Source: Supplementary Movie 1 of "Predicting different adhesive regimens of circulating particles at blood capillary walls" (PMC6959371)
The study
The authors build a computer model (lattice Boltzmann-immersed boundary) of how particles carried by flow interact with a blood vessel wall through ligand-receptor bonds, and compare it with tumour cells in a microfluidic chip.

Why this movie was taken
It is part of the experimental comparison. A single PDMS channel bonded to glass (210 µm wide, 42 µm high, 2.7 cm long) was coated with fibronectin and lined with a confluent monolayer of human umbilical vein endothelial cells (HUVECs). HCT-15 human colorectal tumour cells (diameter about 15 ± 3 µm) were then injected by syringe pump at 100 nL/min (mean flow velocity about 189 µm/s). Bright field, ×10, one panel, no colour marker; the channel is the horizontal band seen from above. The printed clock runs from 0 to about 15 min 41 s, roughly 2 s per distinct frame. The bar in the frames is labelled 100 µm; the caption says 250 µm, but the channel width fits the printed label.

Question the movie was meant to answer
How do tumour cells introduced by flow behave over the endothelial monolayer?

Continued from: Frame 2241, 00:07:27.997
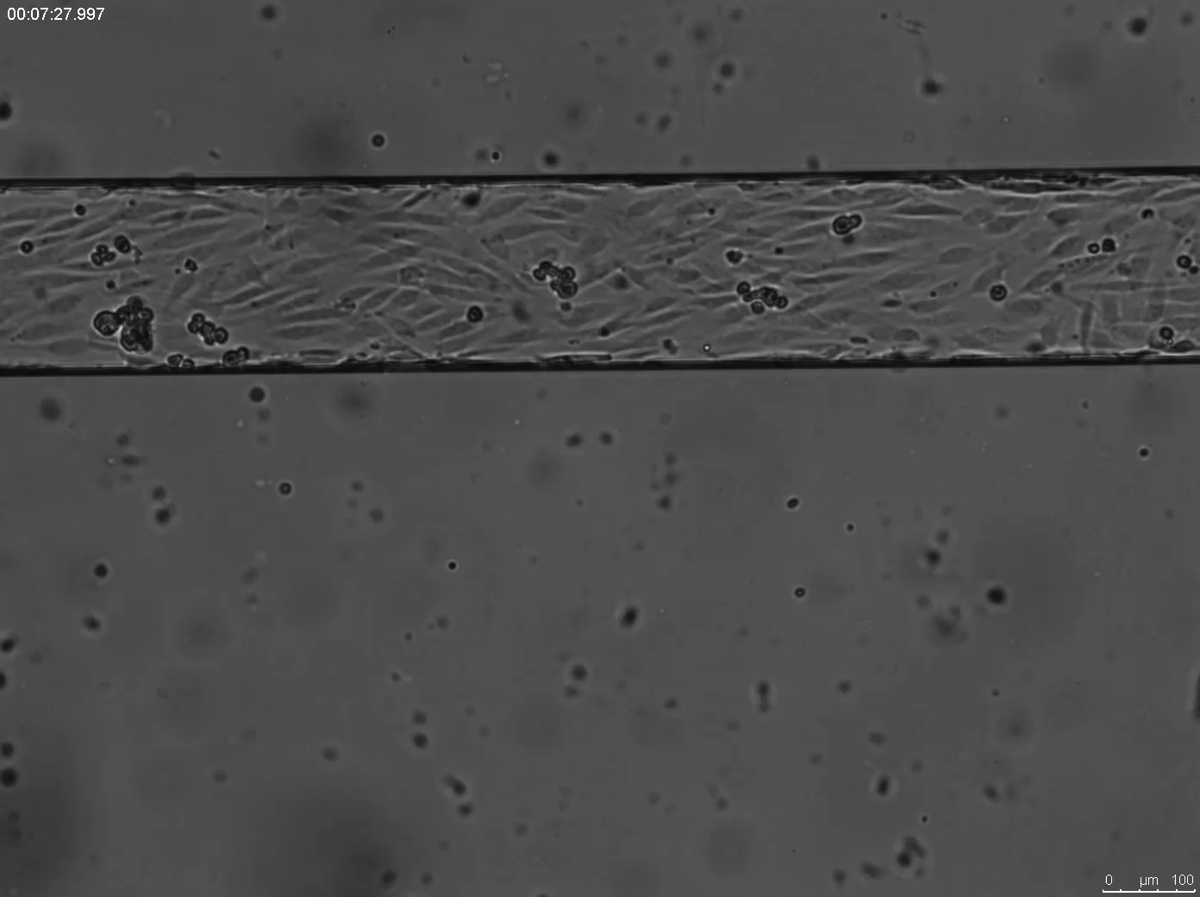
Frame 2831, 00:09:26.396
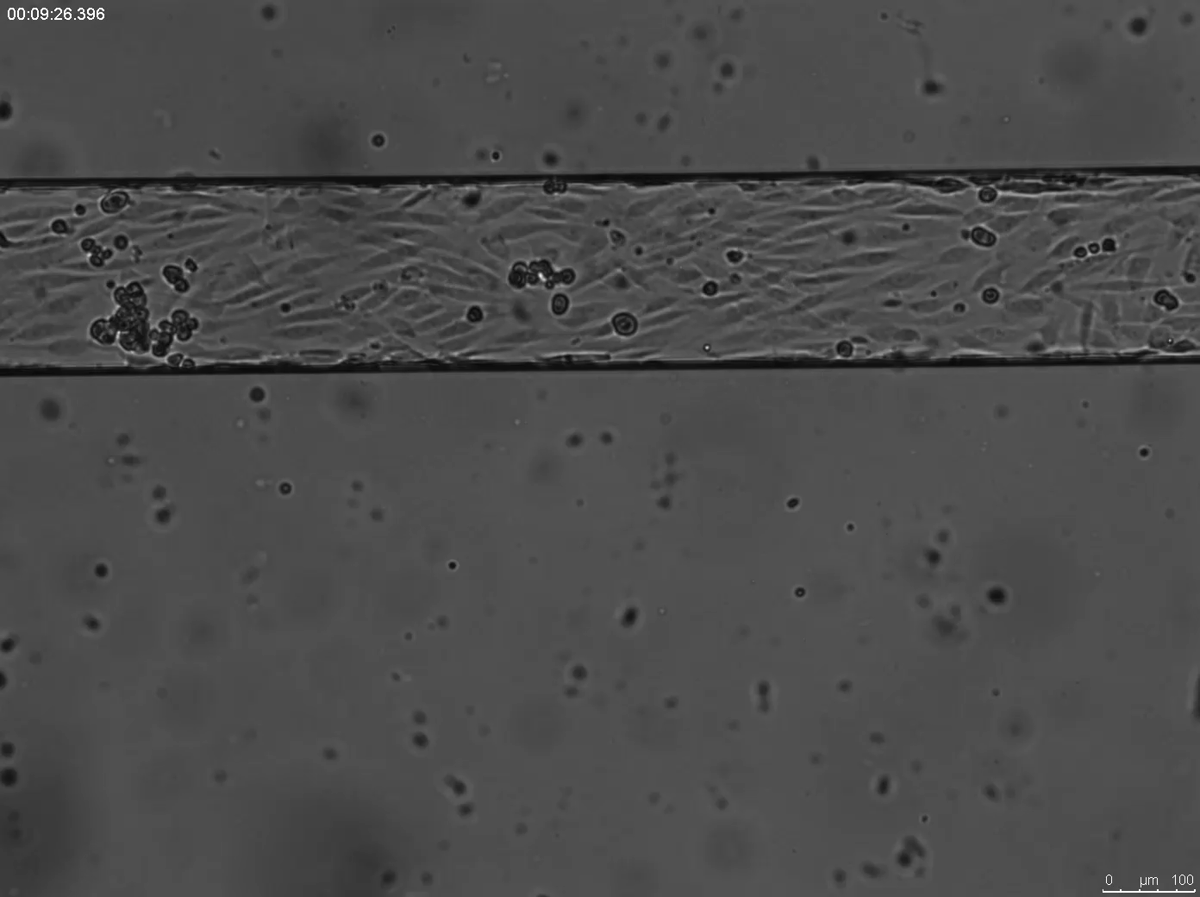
The arrested clump has grown by merging with a neighbouring foothold and by catching new cells. The four or five tumour cells held just upstream slipped about 25 µm by 7:47, crept on and joined it by about 8:27, bringing it to nearly twenty cells. Their attachment was strong enough to slow them but not to anchor them; cell-cell adhesion or blockage by the clump probably finished the job. At about 9:13 a group of about four cells met its upstream side and rode up onto its mid-channel shoulder, rebuilding an arm by recruitment.

The turning chain had moved on by 7:33 and passed the midway group by 7:41. Another aggregate, if the same throughout, averaged about 10 µm/s from 7:47 to 8:27 but in bursts, reached the midway group, and was gone by 8:46. The midway group kept its place but stretched along the flow.

From about 8:06 to 8:11 the flow reversed again: loose cells moved upstream, one by about 200 µm, while the clump's base and the midway group shifted by a few micrometres at most. One upstream cell moved only about 5 µm and also stayed as aggregates passed, suggesting firmer endothelial attachment; whether it expresses more ligand cannot be seen. The HUVECs show no visible retraction, and no tumour cell clearly spreads.

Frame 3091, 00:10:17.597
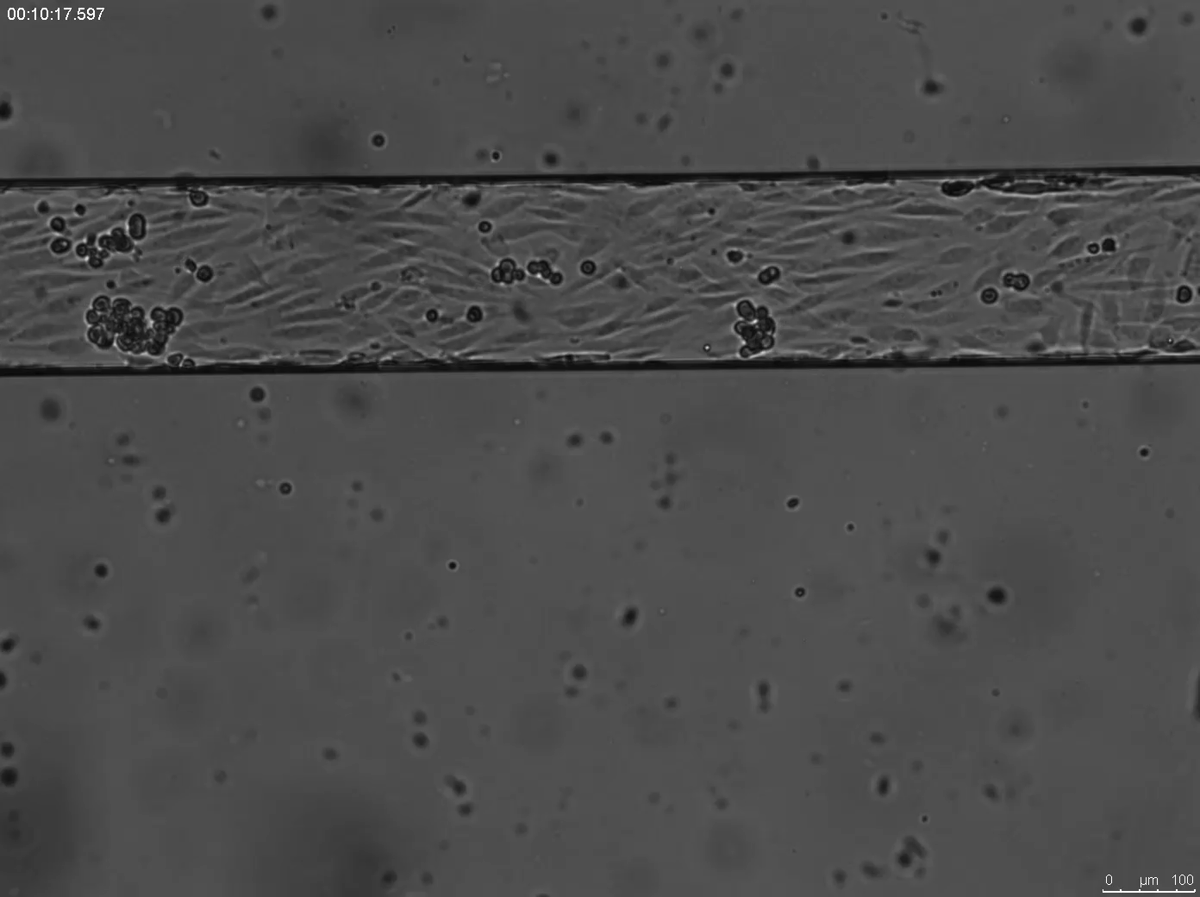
Tumour-cell groups of very different size crawl over the endothelium, but a large one lets go abruptly. Several doublets advanced mostly at 5-16 µm/s. The aggregate of about ten cells that entered near 10:06 also crept at first, speeding up from about 3 to 30 µm/s over some eight seconds, then covered roughly 340 µm in the last 1.6 s, over 200 µm/s and close to free flow. A few contacts probably restrained it and failed together under its large drag; wider reach into faster flow would then carry it. It now sits where one doublet had slowed to under 1 µm/s; whether it has stopped there, or absorbed that doublet, is unclear.

Another doublet touched the clump's upstream edge at 10:01 but was gone 1.6 s later with no gain in the clump's outline, so it probably slipped past. The clump's arm has folded in, making it more compact. The midway group is being drawn apart along the flow, suggesting uneven anchorage. The downstream group has roughly doubled, though its newest cells may only be passing.

One spindle-shaped body at the side wall drew in its downstream end and darkened from about 9:45, perhaps an endothelial cell rounding up. Elsewhere the HUVEC layer looks unchanged.

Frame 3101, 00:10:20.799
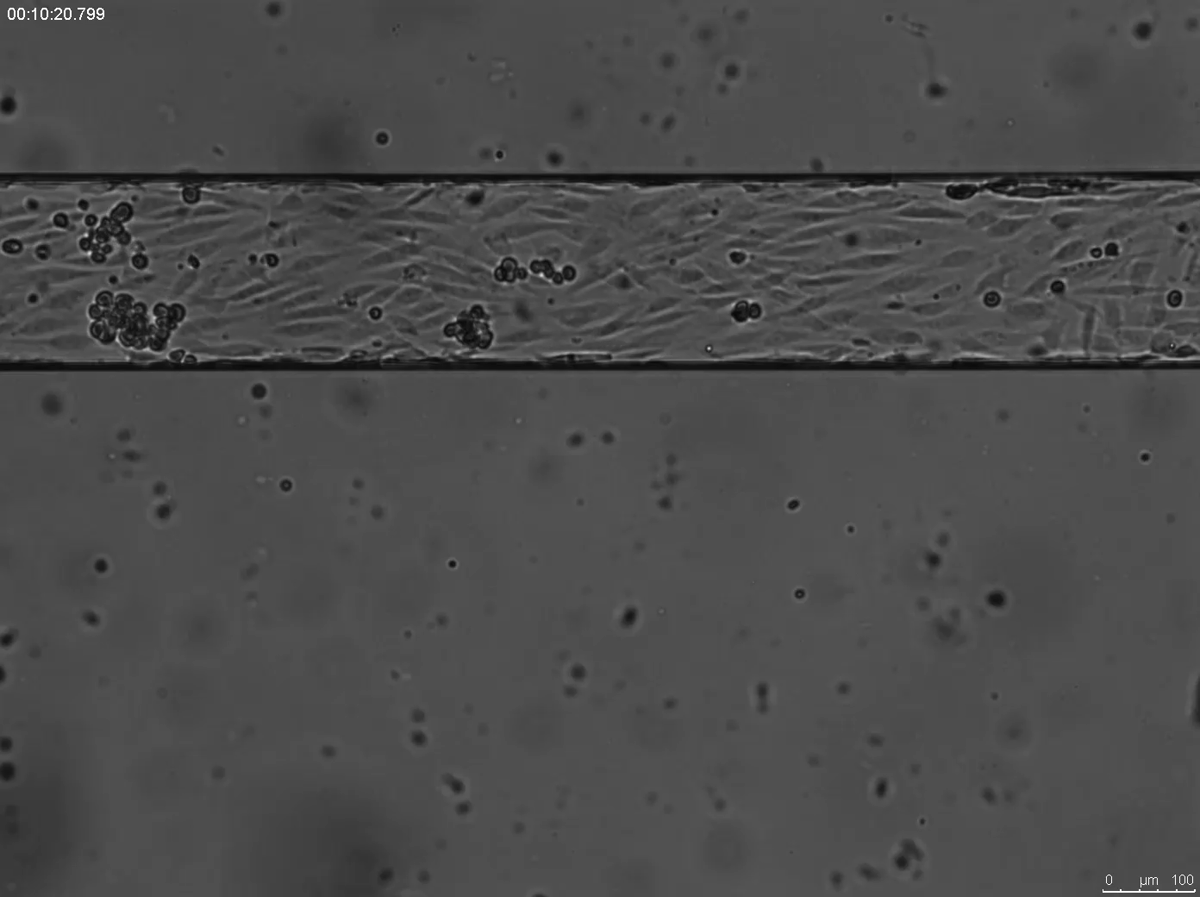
The large tumour-cell aggregate has not been captured, which settles my earlier doubt about whether it had stopped. It advanced about 120 µm in the first 1.6 s and 200 µm in the next, speeding up from about 75 to 130 µm/s. Its slower phase came where the slowed doublet lay, and a doublet remains there, nearly still, after it left. The aggregate probably brushed past or briefly snagged on that pair, whose hold on the endothelium was stronger than its contact with the aggregate. A newly delivered doublet could also explain this.

A single cell crept at about 7 µm/s up to the midway group and now touches its upstream end, perhaps the start of another capture. The aggregate has meanwhile reached a cell that had stayed put just downstream of that group, and now hides it. The downstream group folded without scattering, its outer cell slipping about 20 µm, so cell-cell contacts hold while drag rearranges them. The original clump and the HUVECs show no visible change.

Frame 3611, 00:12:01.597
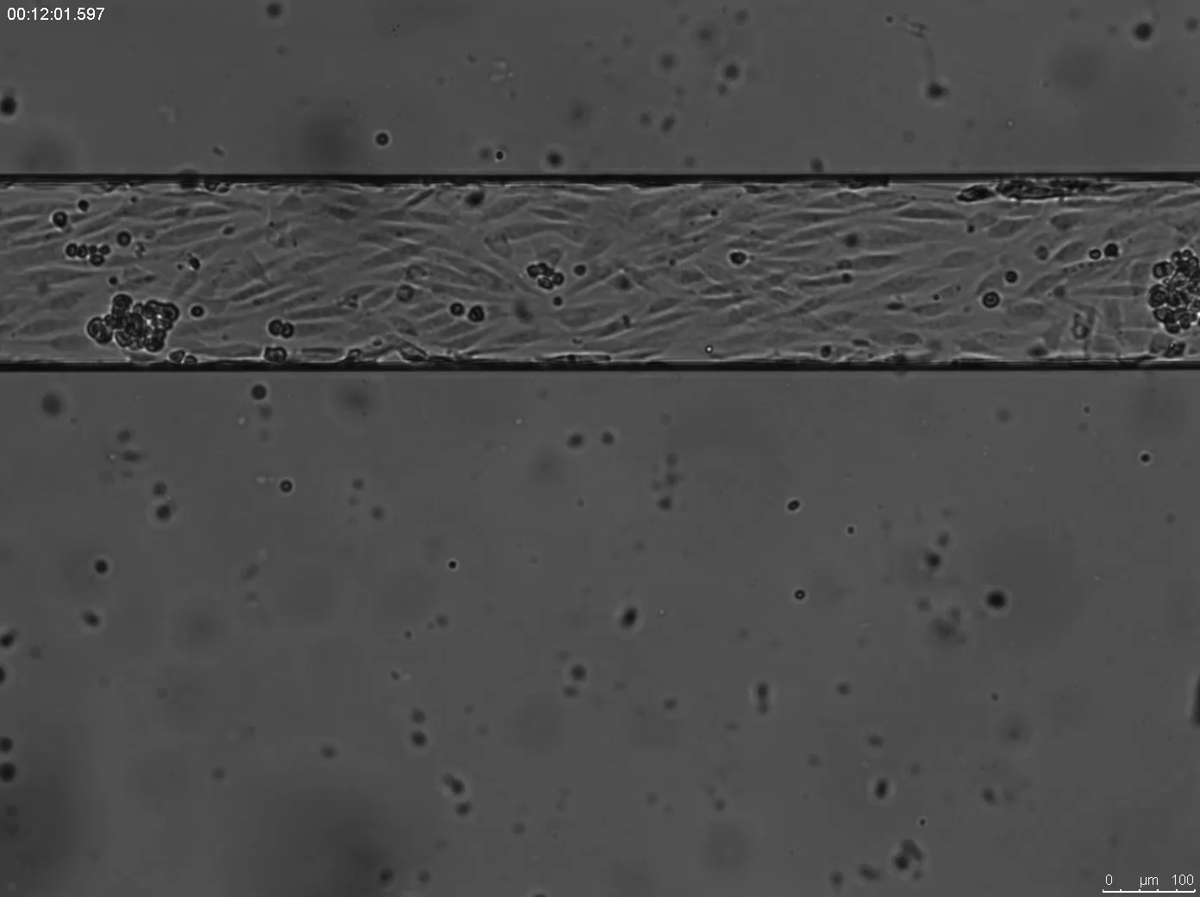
Tumour cells keep turning over while a few anchored cores persist, so weak contacts determine who stays. The ten-cell aggregate lodged against the clump's upstream side by 10:37, swung over its mid-channel shoulder from about 10:46 and was leaving downstream by 10:53. A downstream tail on the clump, present just after, may be cells it left behind or cells it displaced. A trio tore off that tail at about 11:57 and was swept away, while the core held.

The midway group split as its stretching suggested: its downstream trio pulled away at about 10:40 and was swept off by 10:46, while the rest held. Cell-cell bonds there probably failed before the anchoring contacts. A different aggregate then struck the remainder, stayed about 8 s and moved on without taking it. The downstream group lost its newcomers but kept a small core, confirming that they were passing.

The dark spindle at the side wall drew back roughly 10-15 µm against the flow, and by 10:54 an edge cell on the opposite wall had also shortened and darkened, leaving a clear space beside it. This favours contracting endothelial cells over lodged tumour cells. Elsewhere the HUVECs look unchanged. A very large aggregate has just appeared upstream; its fate is unclear.

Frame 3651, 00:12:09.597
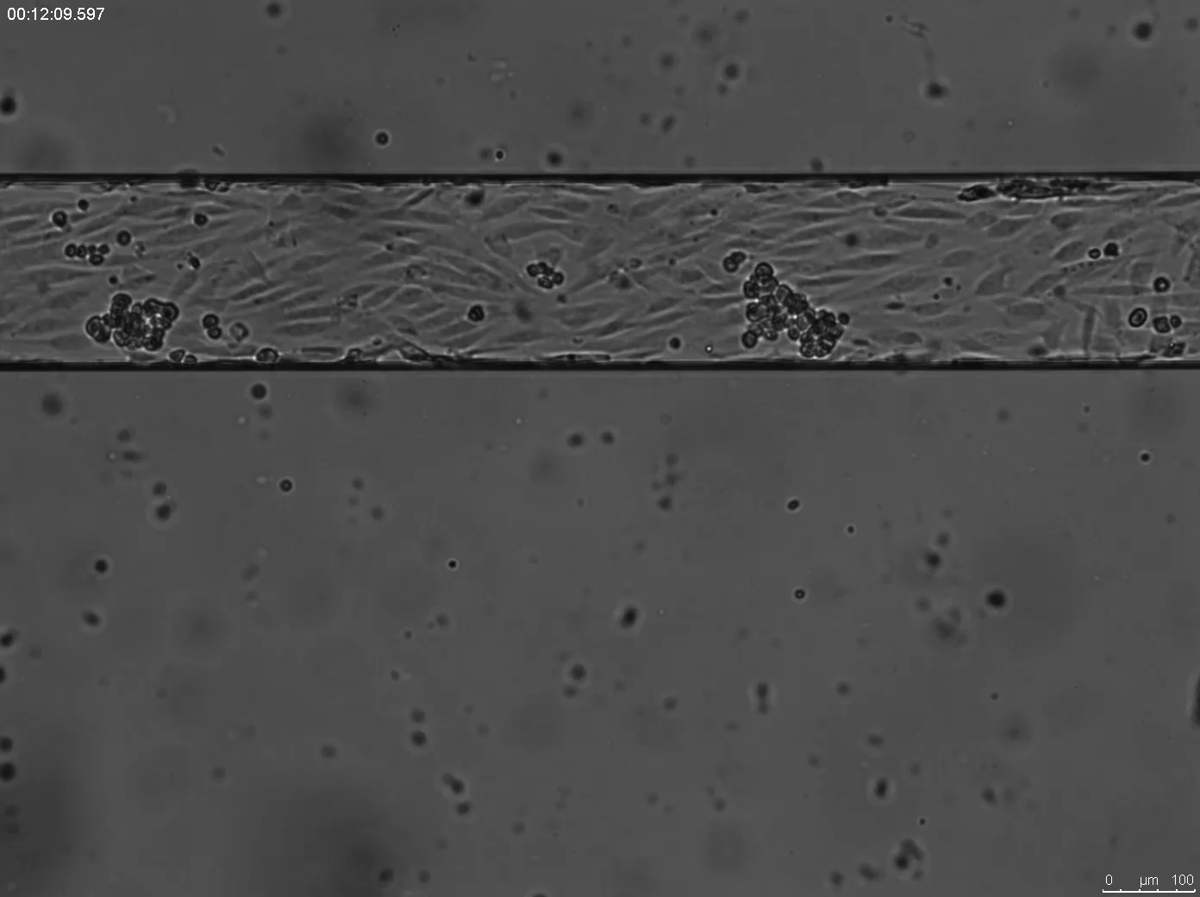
The very large tumour-cell aggregate, at least 30 cells, alternates between dragging over the endothelium and riding freely. It crept at about 10 µm/s up to the far-upstream pair until 12:05, pulled away at roughly 40 µm/s, then covered about 320 µm in 1.6 s (200 µm/s, near mean flow). By 12:10 it had slowed to about 20 µm/s as its front reached a cell that had stayed put throughout, while its rear lobe swung toward the side wall. Smaller cells kept being replaced during its slow phase, so stalled pumping is unlikely. Probably a few bonds or snags restrained it, broke together under its large drag, and new contacts then formed. Its two lobes stayed joined, so cell-cell adhesion outlasted wall contact.

A single cell held upstream for more than five minutes was gone once the aggregate had passed, so a long-lived attachment could still be broken or the cell collected. The far-upstream pair was neither dislodged nor collected. A few cells left where its rear had been now creep at about 4 µm/s; they may have been shed or newly delivered. Nearer the original clump, a doublet slowed from about 20 to 5-9 µm/s as it approached. The clump, midway group and HUVECs show no visible response.

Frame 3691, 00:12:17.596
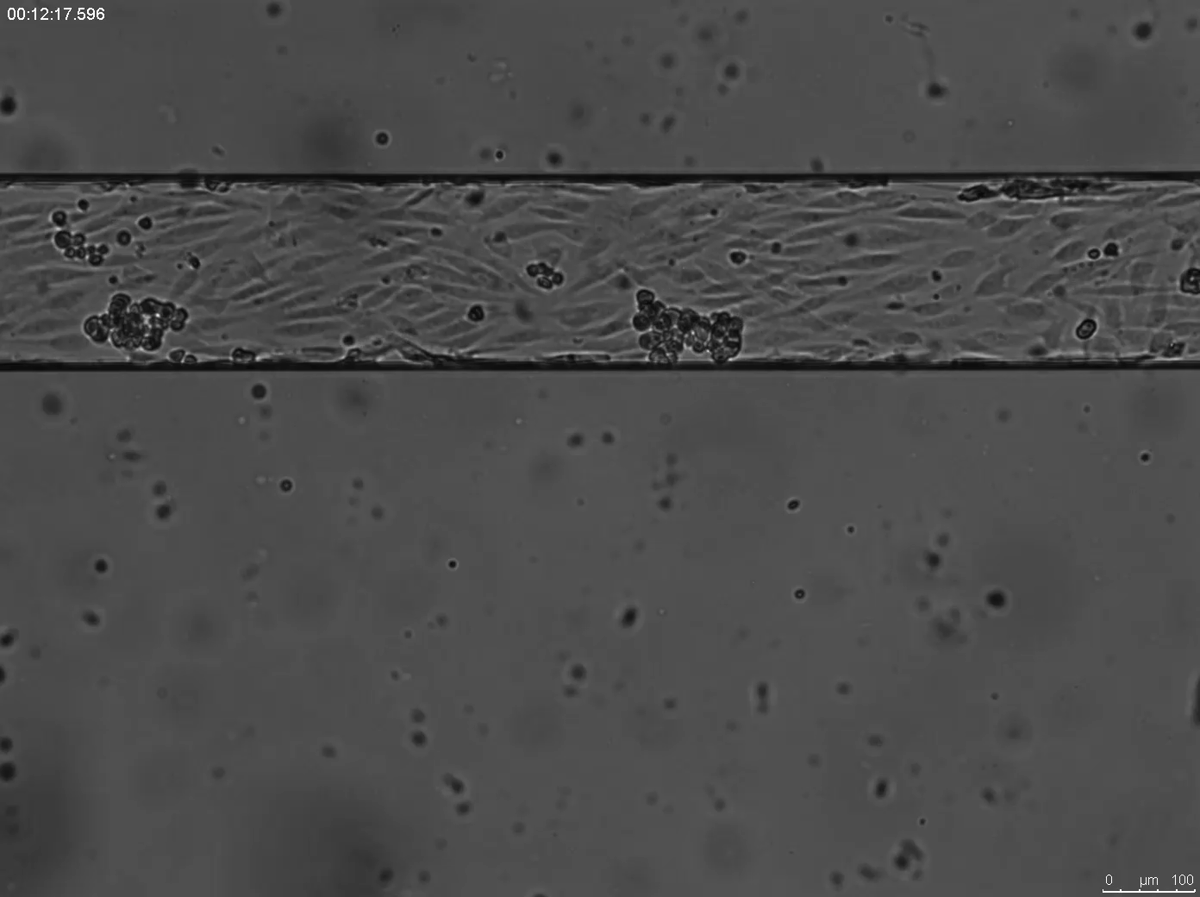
The very large tumour-cell aggregate is dragging along the endothelium instead of riding free again. It advanced about 120 µm in 8 s, unevenly at roughly 9-25 µm/s without a full stop, as expected if wall contacts keep forming and giving way. It also shifted toward the side wall and now appears to touch it, so slower near-wall flow and friction could brake it as much as ligand-receptor bonds. Its lobes stay joined, and the single cell it reached earlier remains in place behind it, again holding the endothelium more firmly than the aggregate.

The doublet nearing the original clump touched its upstream edge by about 12:13 and has stayed, probably a capture. Other cells beside the midway group were gone within a frame or two, so flow continues and contact alone rarely holds. One or two cells have newly reached the downstream group; whether they stay is unclear. A small body far upstream creeps at about 7 µm/s. The HUVECs show no visible response.

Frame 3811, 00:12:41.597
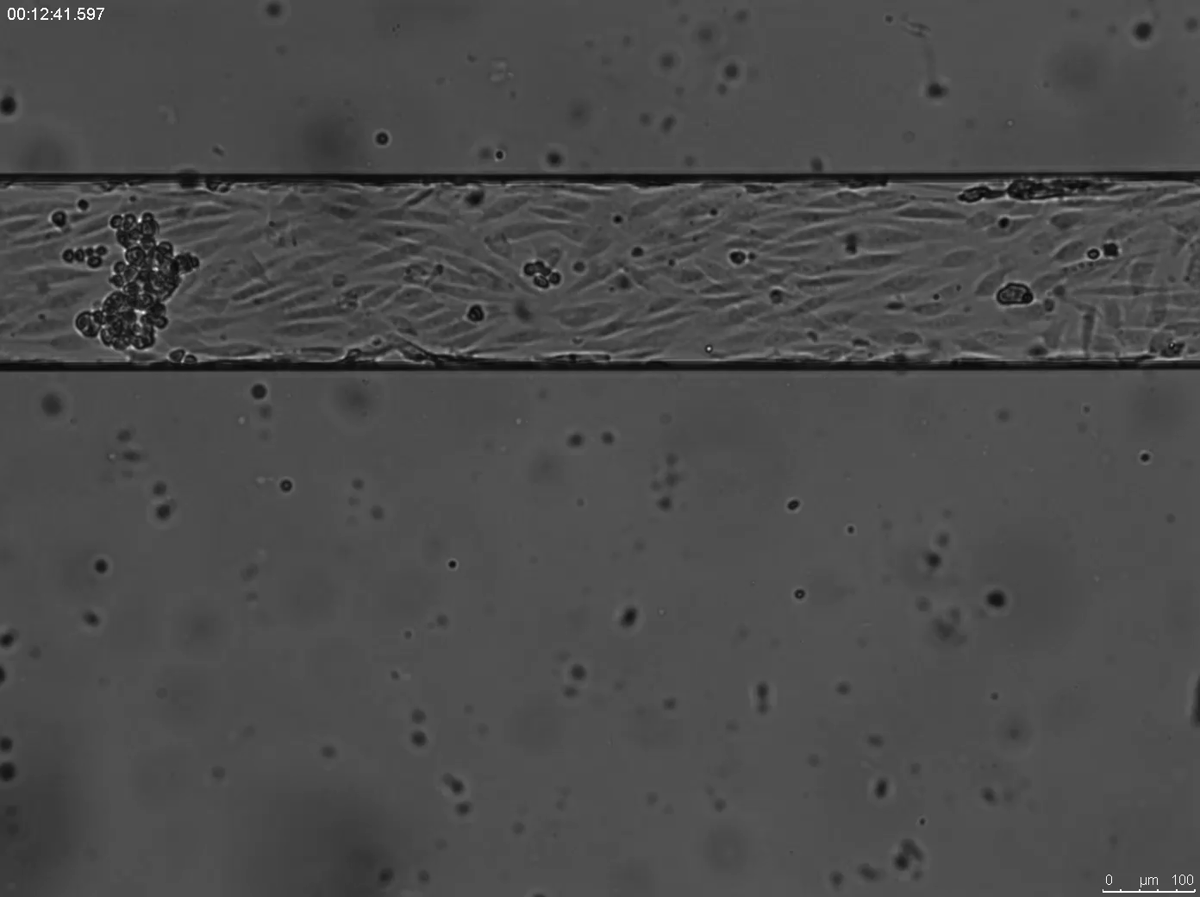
The very large tumour-cell aggregate has run into the original clump and is swinging around it, so the held cells now act as an obstacle or adhesive anchor for a mass larger than themselves. It passed the midway group without dislodging it, at about 50 µm/s on average, then slowed to about 6 µm/s over a fixed single cell, which reappeared in place once it had gone by. After tumbling and speeding up again, it met the clump between 12:34 and 12:38. It now stands across the channel, and together they span roughly three quarters of its width.

The clump's core slipped at most about 10 µm, so its wall attachment has so far withstood the load. E-cadherin could link the masses, but simple wedging is equally possible and a few seconds cannot establish capture. A small wall-side pair disappeared as the aggregate passed, perhaps collected or swept off. The downstream group kept a chain of about four cells but lost others. Two neighbouring HUVECs at one side wall have begun to part, with a thin thread still joining them; the sheet on the floor shows no gap.

